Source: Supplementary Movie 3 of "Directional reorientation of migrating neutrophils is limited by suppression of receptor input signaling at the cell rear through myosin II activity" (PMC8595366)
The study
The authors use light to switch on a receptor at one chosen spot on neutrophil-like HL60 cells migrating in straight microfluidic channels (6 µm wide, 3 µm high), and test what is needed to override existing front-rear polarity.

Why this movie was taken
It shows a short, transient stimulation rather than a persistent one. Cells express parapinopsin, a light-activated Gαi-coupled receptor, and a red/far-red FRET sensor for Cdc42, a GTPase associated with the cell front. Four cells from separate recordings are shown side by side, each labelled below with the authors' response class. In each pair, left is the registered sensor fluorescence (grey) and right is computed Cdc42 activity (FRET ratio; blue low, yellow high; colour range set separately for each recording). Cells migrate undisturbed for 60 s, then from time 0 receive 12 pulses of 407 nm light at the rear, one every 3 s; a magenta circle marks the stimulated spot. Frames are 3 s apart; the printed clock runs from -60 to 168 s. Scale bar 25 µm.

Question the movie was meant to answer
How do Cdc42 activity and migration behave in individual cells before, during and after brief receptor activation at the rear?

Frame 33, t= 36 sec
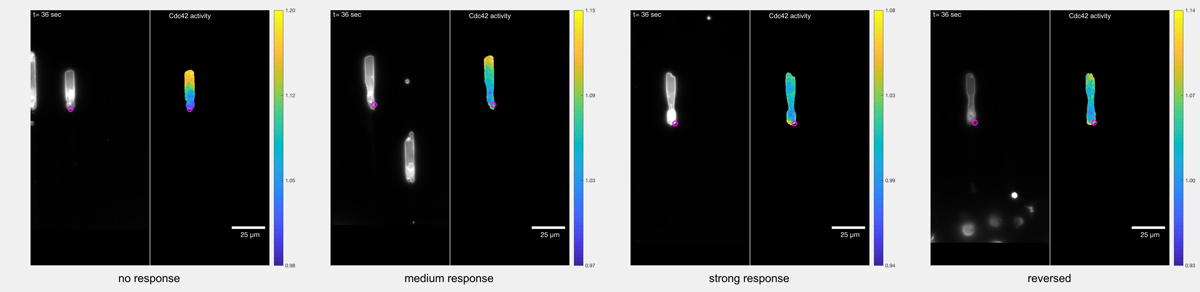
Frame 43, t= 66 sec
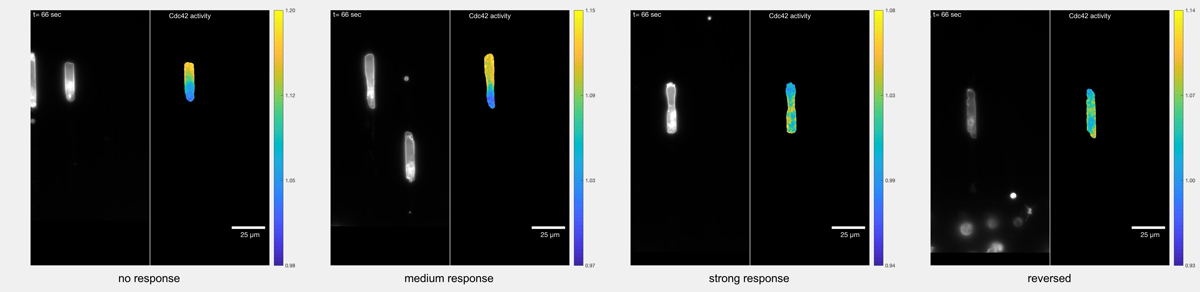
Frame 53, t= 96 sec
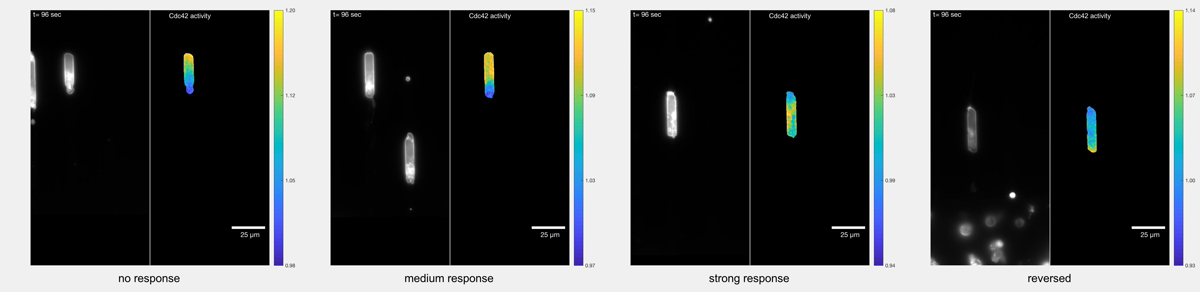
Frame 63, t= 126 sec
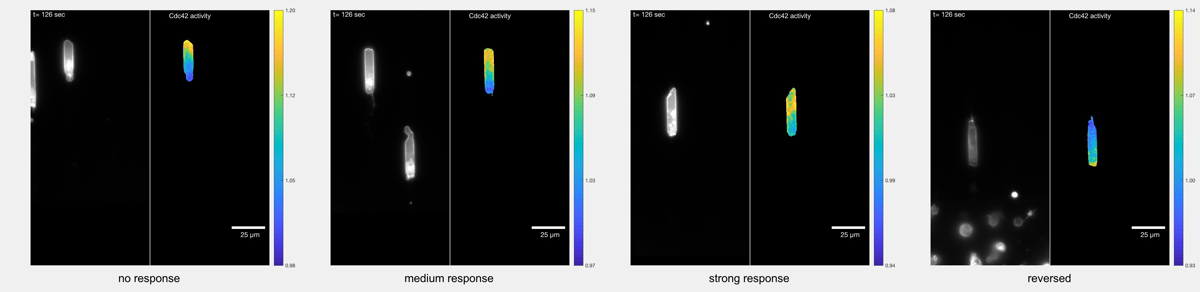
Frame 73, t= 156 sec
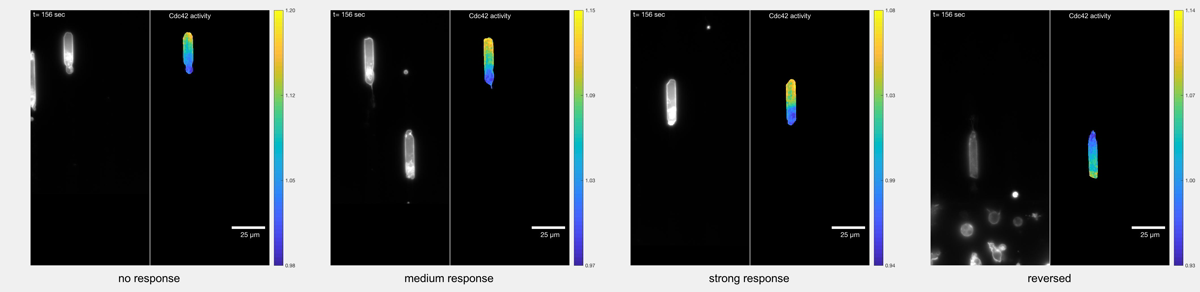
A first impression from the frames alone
The Cdc42 maximum seems to travel from the lit rear back through the cell to the old front. After about 48 s the compact cap at the lit end breaks up. High activity then lies in the waist and rear half (about 63-75 s), around mid-cell (about 81-102 s), in the front-side half (about 114 s), and finally at the original tip. The old front is the lowest region for part of this time. The axis therefore seems to recover by a maximum passing through the cell interior, rather than by the old front simply re-igniting while the rear fades. I infer a slow travelling zone, a drifting unstable peak, or transport of front components. Independent patches that appear in this order by chance remain possible, because the map is mottled.

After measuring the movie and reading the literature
Cdc42 recovery starts mid-cell, then reaches the tip
In the one suitable cell filmed, after a brief light stimulus made a neutrophil-like cell back up, the "front" signal Cdc42 first returned in a broad zone inside the cell while the lit end faded separately, and only about 40 s later reached the old front tip.

A neutrophil-like cell lit briefly at its rear backs up and, in the strong-response class, then returns to its first direction. The reader proposed that the Cdc42 maximum travels from the lit rear through the cell to the old front. In the single strong responder filmed with this sensor (1 of 1), half of this holds.

What fails is the origin. The cap at the lit end is still bright, as a separate peak, when activity rises almost together through the middle and rear half at about 57-69 s. Nothing is seen leaving it, and the rear then fades in place. In lab coordinates the interior zone is nearly still until about 108 s while the cell slides backward past it, so some apparent forward motion belongs to the cell. Rear mottling partly follows bright internal structures.

What holds is an interior maximum. From 66 to 126 s the middle exceeds both ends, by up to 0.023 in ratio against a noise of 0.005. The old front lags: half-rise is about 65 s in the middle, 78 s a fifth of the way in and 111 s at the tip, in similar order on both rims. Neither the medium nor the reversed cell shows such a maximum. The zone coincides early with the waist but outlasts it; overlap with the nucleus could not be excluded.

The best account is two processes: local decay at the lit rear, and renewed activation in the cell body that reaches the old tip last. Why the tip lags is untested. A myosin-rich temporary rear is attractive: myosin gathers near the old front in averaged strong responders. But in the one strong myosin cell the absolute tip signal was not raised at 63-111 s, and relative tip myosin stayed high to 135 s, after Cdc42 would have returned. Recovery below the tip also persists under ROCK inhibition. A residual local inhibitor, as described for Rac in HL-60 cells, or a wave from mid-cell remain open. The companion paper found Cdc42 responses stay local and fall when light stops, which disfavours spread from the lit spot.

The source paper already plots the essentials: its average of 44 strong responders shows rear fading in place and recovery beginning inside the tip. The passages I read do not discuss it. What remains is single-cell timing in one cell, of modest interest until single-cell kymographs are available.

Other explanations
1. A single peak migrating from lit rear to old front (reader's version): 0.07. For: ordered half-rises in the front half. Against: coexisting cap and mid-zone, near-simultaneous mid and rear rise, no diagonal band in the class average.
2. A forward-propagating activation front from mid-cell: 0.2. For: ordered times on both rims. Against: one cell, uneven advance, lab-frame peak stationary for about 45 s.
3. Substrate-fixed zone with the cell sliding past: 0.15 as main cause. Fits 60-108 s, not the later filling of the tip.
4. Shape or optical artefact: 0.12. For: ratio is high where the cell is narrow at 48-60 s (correlation -0.94 to -0.64); Supplementary Fig. 5c marks the nucleus at about 0.55-0.85 from the rear, overlapping the recovery zone. Against: the width relation is gone or inverted at 96-114 s (+0.3 to +0.7) and the zone outlives the waist. My nucleus tracking failed after stimulation, so a nuclear contribution is not excluded.
5. Local inhibitor left at the old front after long activity: 0.25 as a contributor; untested.
These overlap and need not sum to 1.

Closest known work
Nearest: PMC8595366 (source, opened). It plots class-average recovery below the tip. What is left as new is only the single-cell timing (mid-cell about 65 s, tip about 111 s) and the near-stationary lab position, in 1 cell.
PMC8595684 (Bell et al., companion, opened at passages): same opsin and sensor; Cdc42 falls when light stops and stays local (>6 um nearly unchanged), which disfavours spread from the lit end; cites travelling Cdc42 waves when actin is depolymerised. Differs: nonpolarised or slow cells, TIRF.
PMC10553818 (Town and Weiner, opened at passages): local Rac inhibition at HL-60 fronts, overshoot to the unstimulated side, 90 s recovery half-time. Differs: Rac, opto-PI3K, latrunculin.
PMC10150694 (opened at passages): retracting edges commit to retraction, ROCK limiting sensitivity until done. Differs: bifurcating channels.
PMC13279283, PMC5762918, PMC11378572 (abstracts only): Rac-Rho mutual activation at distance; cortical and Cdc42-linked waves in immune or mast cells.

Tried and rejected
Travel from the lit rear: rejected. Random patches: rejected for the front half by agreement of both rims, accepted for part of the rear mottling. Waist artefact: rejected as a full account. Interior maximum in medium and reversed cells: not above noise. Myosin clearance as the gate: measured and not supported. Nucleus tracking: failed after stimulation, the detected zone jumped to 0.5-0.66 or most of the cell. Half-rise analysis for the other two cells crashed; later trough-and-rise amplitudes do not give order. Fig. 4d was read by eye; file not accessible for digitising. The first attempt to isolate the myosin cell failed. Whether Cdc42 leads the second turn is unresolved: cell halves cross at 99 s, velocity hovers at zero at 96-108 s. The medium cell's abrupt mid-cell step near 52 s is unexplained.

